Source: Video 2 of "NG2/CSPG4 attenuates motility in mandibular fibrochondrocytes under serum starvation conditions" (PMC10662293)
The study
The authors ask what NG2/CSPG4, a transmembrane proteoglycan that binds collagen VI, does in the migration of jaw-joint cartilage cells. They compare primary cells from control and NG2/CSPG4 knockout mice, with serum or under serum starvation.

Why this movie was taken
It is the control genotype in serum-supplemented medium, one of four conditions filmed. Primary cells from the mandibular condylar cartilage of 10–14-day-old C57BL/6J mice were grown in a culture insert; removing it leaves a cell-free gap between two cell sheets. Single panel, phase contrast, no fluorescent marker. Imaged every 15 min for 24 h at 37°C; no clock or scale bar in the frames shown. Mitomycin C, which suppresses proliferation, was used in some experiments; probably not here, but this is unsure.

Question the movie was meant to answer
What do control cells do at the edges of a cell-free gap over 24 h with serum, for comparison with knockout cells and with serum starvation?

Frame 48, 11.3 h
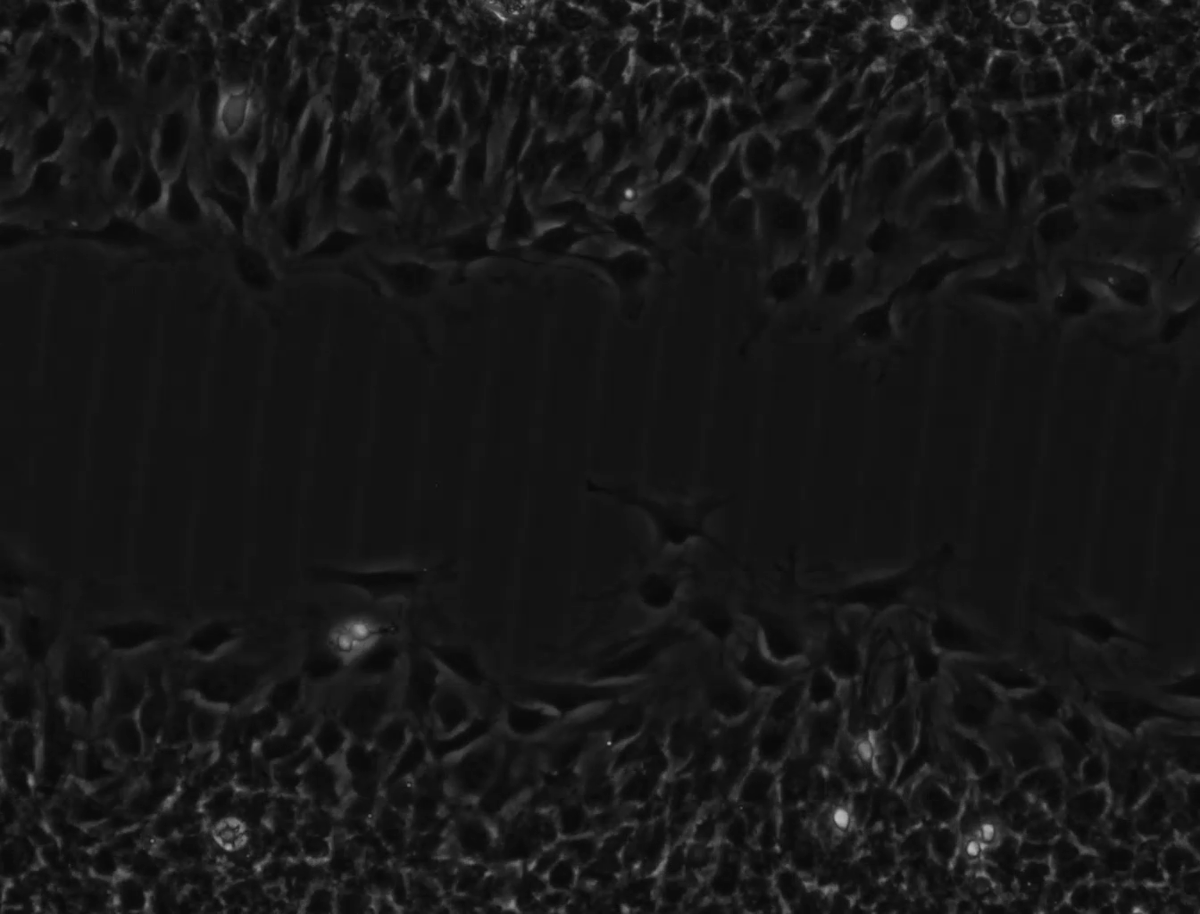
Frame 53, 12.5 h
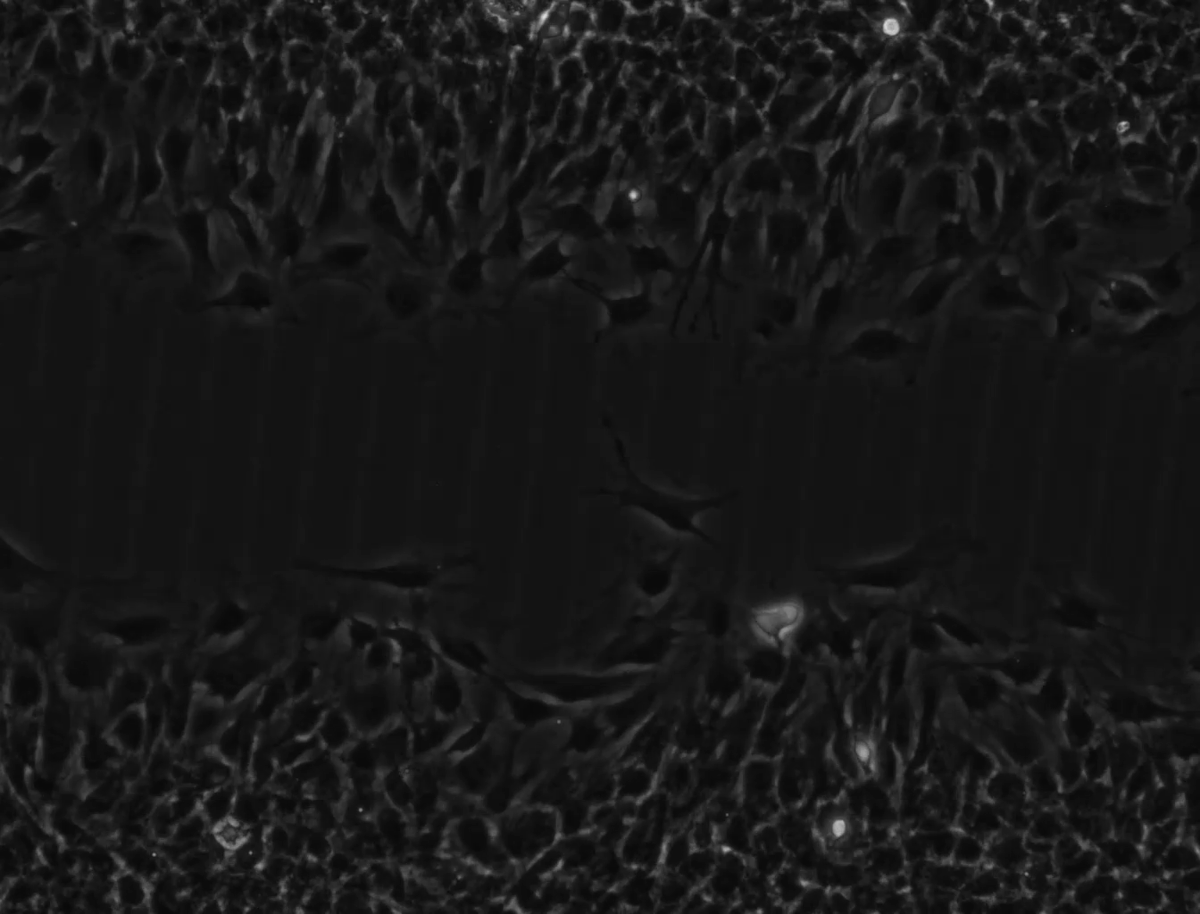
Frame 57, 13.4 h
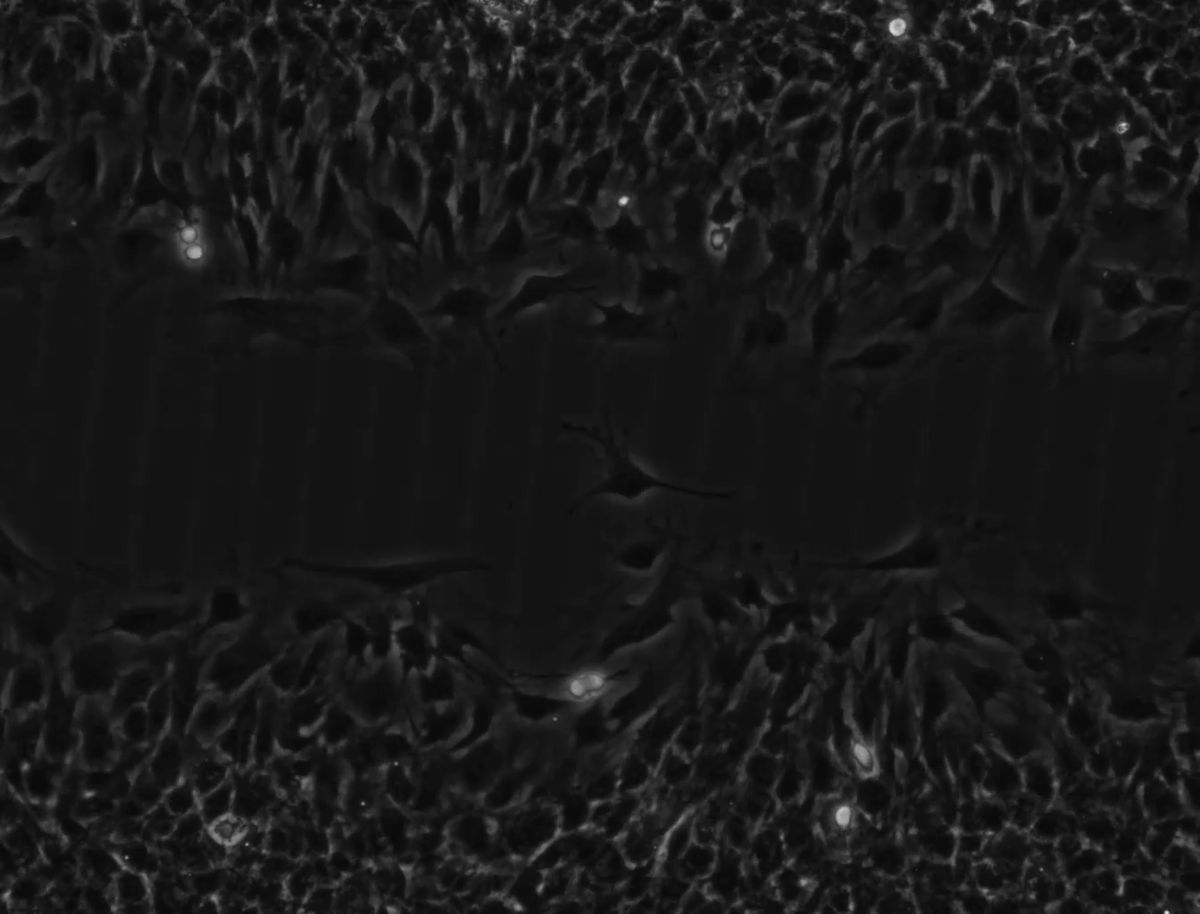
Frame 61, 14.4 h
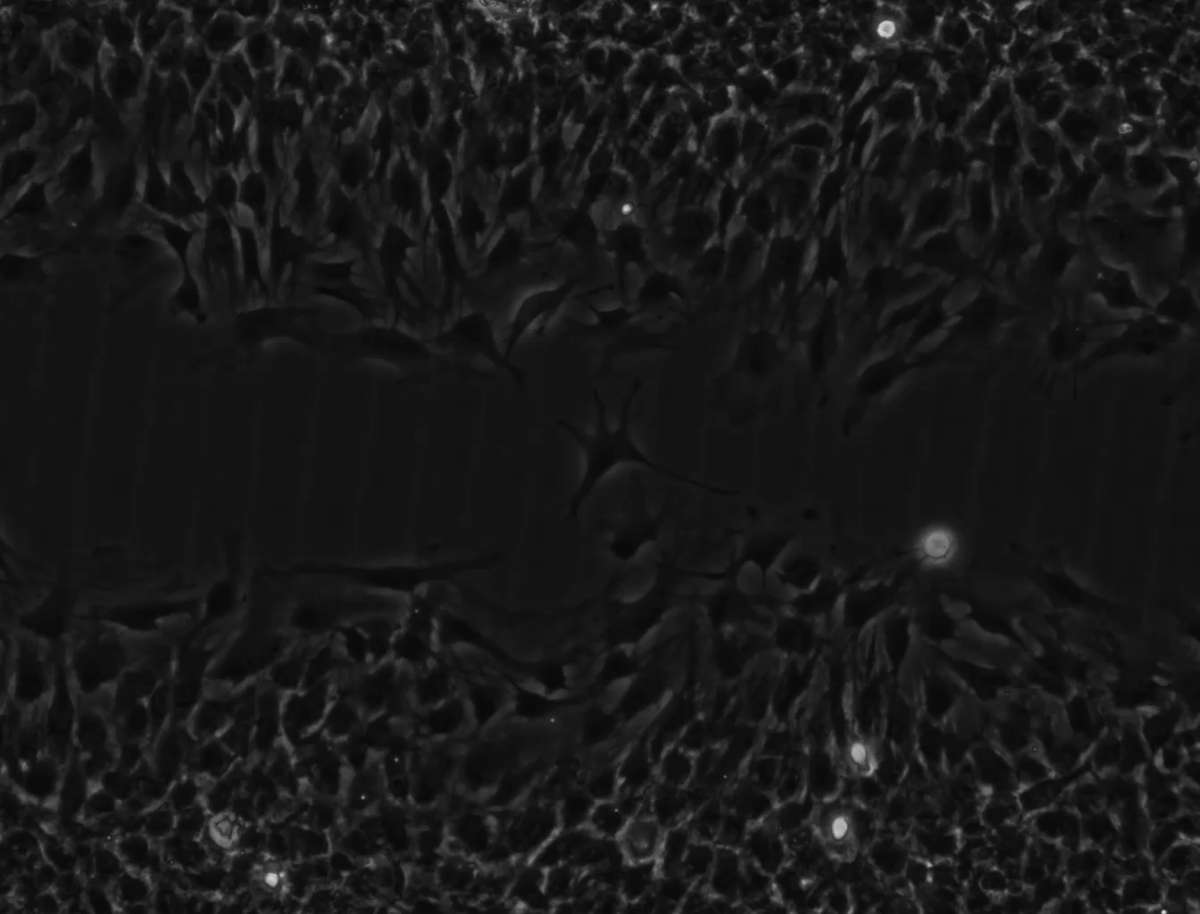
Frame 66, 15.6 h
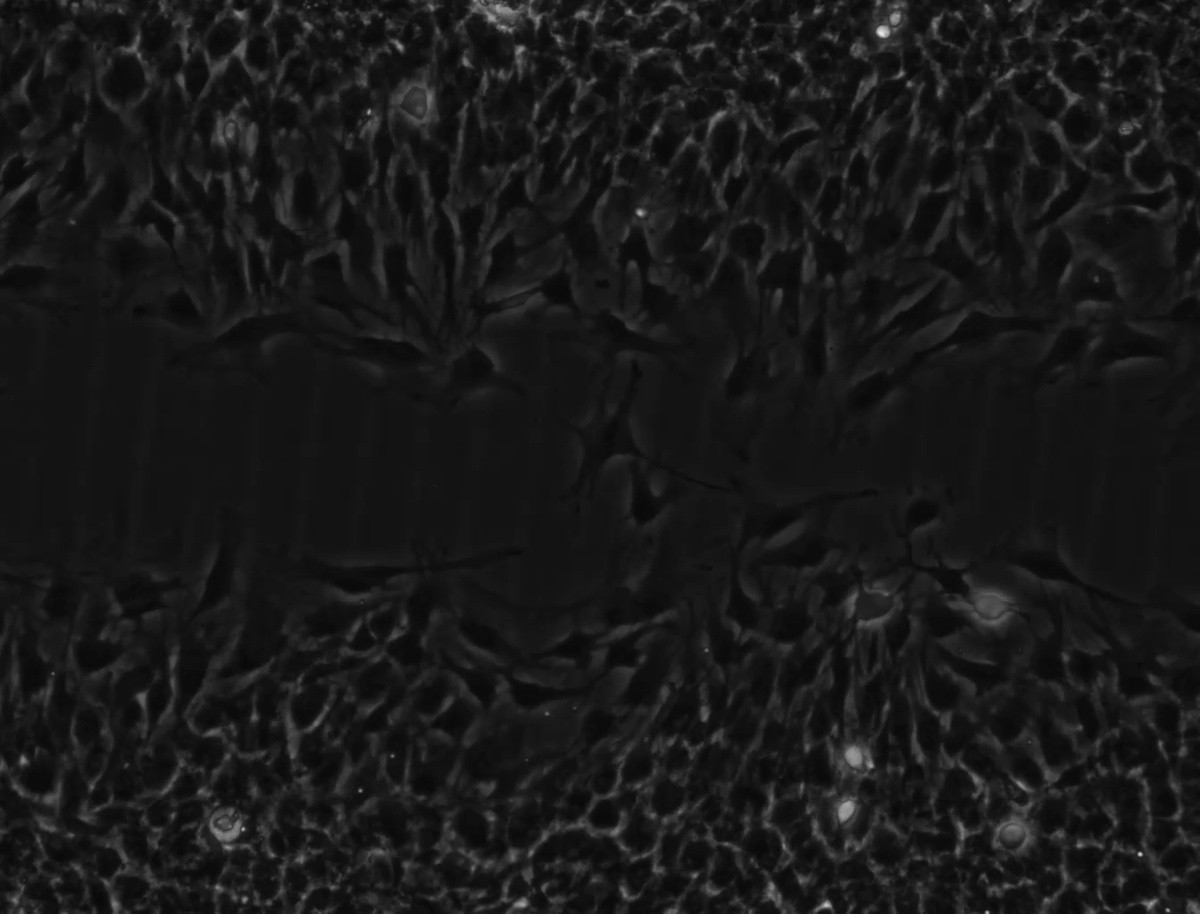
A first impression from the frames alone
One margin-parallel cell stalls its stretch of front for hours while the opposing margin keeps moving. Seen: from about 11.3 to 19.9 h a thin, very elongated fibrochondrocyte lies along the lower edge, and that stretch creeps only slightly. By rough contact-sheet estimate, the same region covered several times that distance between 5.3 and 11.3 h. The upper margin facing it keeps advancing over this period, so medium, serum or time in culture cannot explain the stall. The notes say such cells frame space, but not that one edge almost stops while its partner continues. Inference: a cell stretched between lateral adhesions, possibly with a contractile actin arc, may put its traction parallel to the edge and hold back the cells behind it. A local difference in substrate or matrix left by the insert could do the same.

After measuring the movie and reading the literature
Edge cell lies sideways and stops advancing
In one movie of two cartilage-cell sheets closing a gap, a stretched cell lying along one edge stopped advancing for about six hours while the opposite edge kept coming; why it stopped was not tested.

What is untested comes first. This is one cell in one phase-contrast movie. Nothing was cut, stained or pulled on, so no cause is shown, and the stall was not cleanly repeated in any of the four other movies.

What is seen is solid. A slender cell lying along the lower margin, in columns 360-440, stops at 10.3 h. For about six hours (frames 44-68) it moves no more than 8 px, while the facing edge advances at about 14.5 px/h and other lower stretches at 12-13 px/h. Static specks show little stage drift as the stall began, though drift after frame 59 was not checked. The first reader placed the start an hour late and the full arrest too long.

Two readings compete. In the first, the cell has turned along the margin and no longer crawls forward. Its stop coincides with the turn and its restart with loss of alignment. All 3 sustained halts in the movie have margin-aligned edges, against a 23% base rate (p=0.008), and another stretched cell lies at the upper-edge halt. In the second, a protruding stretch waits for its flanks, as reported for MDCK epithelium (PMC4510701). This cell fits: its lead fell from 79 px to about zero and then it moved. But only 1 of 5 sustained halts across the two serum movies did so, and 9 of 16 prominent stretches in the main movie did not halt. I first preferred the second reading; the counts move me to the first, at about 45% against 30%.

Neither is settled. Alignment is not sufficient: 16 of 20 aligned episodes in this movie and 9 of 10 in the knockout-with-serum movie kept moving or were not clean halts. Among leading stretches alignment made no difference. The halt rule was chosen after seeing the event, and slow edges may simply let cells turn.

The stronger claim, that the cell holds back its sheet, is poorly supported. The row behind slowed to 1.0 px/h for about three hours, then recovered; cells 80-180 px behind were no slower than elsewhere, and protrusions crossed the cell. A speck picked up near the stall line leaves a substrate effect possible.

The source-paper text and figures opened report whole-gap closure, counts and reporter tracks, with no local stall. What remains new is small: a fibroblast-like example with the opposite margin as control. The deciding test is to compare equally advanced edge cells lying along or across the margin, and cut one that lies along it.

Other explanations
A protruding stretch waits for its flanks (about 30%; my first choice, lowered by the count). For: this cell's lead fell 79, 69, 50, 42, 36, 15, 5, 1.5 px while it stood still, and it moved when level; lead correlates with slow later advance (-0.32, partly regression to the mean); PMC4510701 reports such halts in MDCK. Against: only 1 of 5 sustained halts in the two serum movies (main and Video 3) began ahead and restarted on levelling. Of 16 prominent episodes in main, 9 did not halt; some of the 7 counted as halted are strongly negative and probably segmentation errors. In Video 3, 10 of 20 halted, with the same problem. Neighbours later overtook the cell (y=493 against 536 at frame 84).

The parallel cell actively holds back the cells behind (about 15%). For: the adjacent layer was slowest there at frames 60-72 (1.0 px/h against 2.9-9.7 in other lower segments). Against: that layer recovered to 7.2 px/h at frames 72-84; cells 80-180 px behind were no slower than elsewhere; protrusions crossed the cell.

Local substrate or debris (about 7%). A static speck at (454, 577) beside the stall line was picked up by the cell at about frames 46-53; not fully excluded.

Drift, splice or segmentation artefact (under 3% for this event).

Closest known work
PMC4510701 (opened) is nearest: in MDCK gaps, prominent regions 'remained on halt until neighbouring negative regions reached up to the same level'; purse-string cables run along concave edges. Same: local halts of a protruding edge and release on levelling. Different: epithelium, moulded multicellular shapes, actin and force measured. Left as new: one fibroblast-like edge cell lying along the margin during the halt, with the facing margin as an internal control, and other halts in the movie that did not start from a lead.

PMC10482382 (opened): convex edges crawl, concave edges form cables; MDCK and modelling, no hours-long stall in the passages read.

PMC12527913 and PMC4309897 (listings only): edge curvature and cable forces in epithelia.

Searches for fibroblast edges slowed by margin-parallel cells found no direct match.

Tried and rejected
My first conclusion, that prominent stretches wait for their flanks, was demoted after the counts in checks. First optical-flow run returned nothing; the rerun at lower resolution probably underestimates speed and is used only to compare columns. Wide column bins mixed the cell with the sheet behind, so narrow columns and a breakpoint fit were used. A looser automatic stall search also flagged bridged regions with opposing speeds up to 63 px/h, so it is not used as a count. Alignment did not correlate significantly with speed in serum-free Videos 1 and 4 (p=0.14 and 0.08), and once lead was controlled had little effect in Video 3 (13.2 against 15.4 px/h). Viewing Video 3 showed parallel edge cells but no equally clear stall.

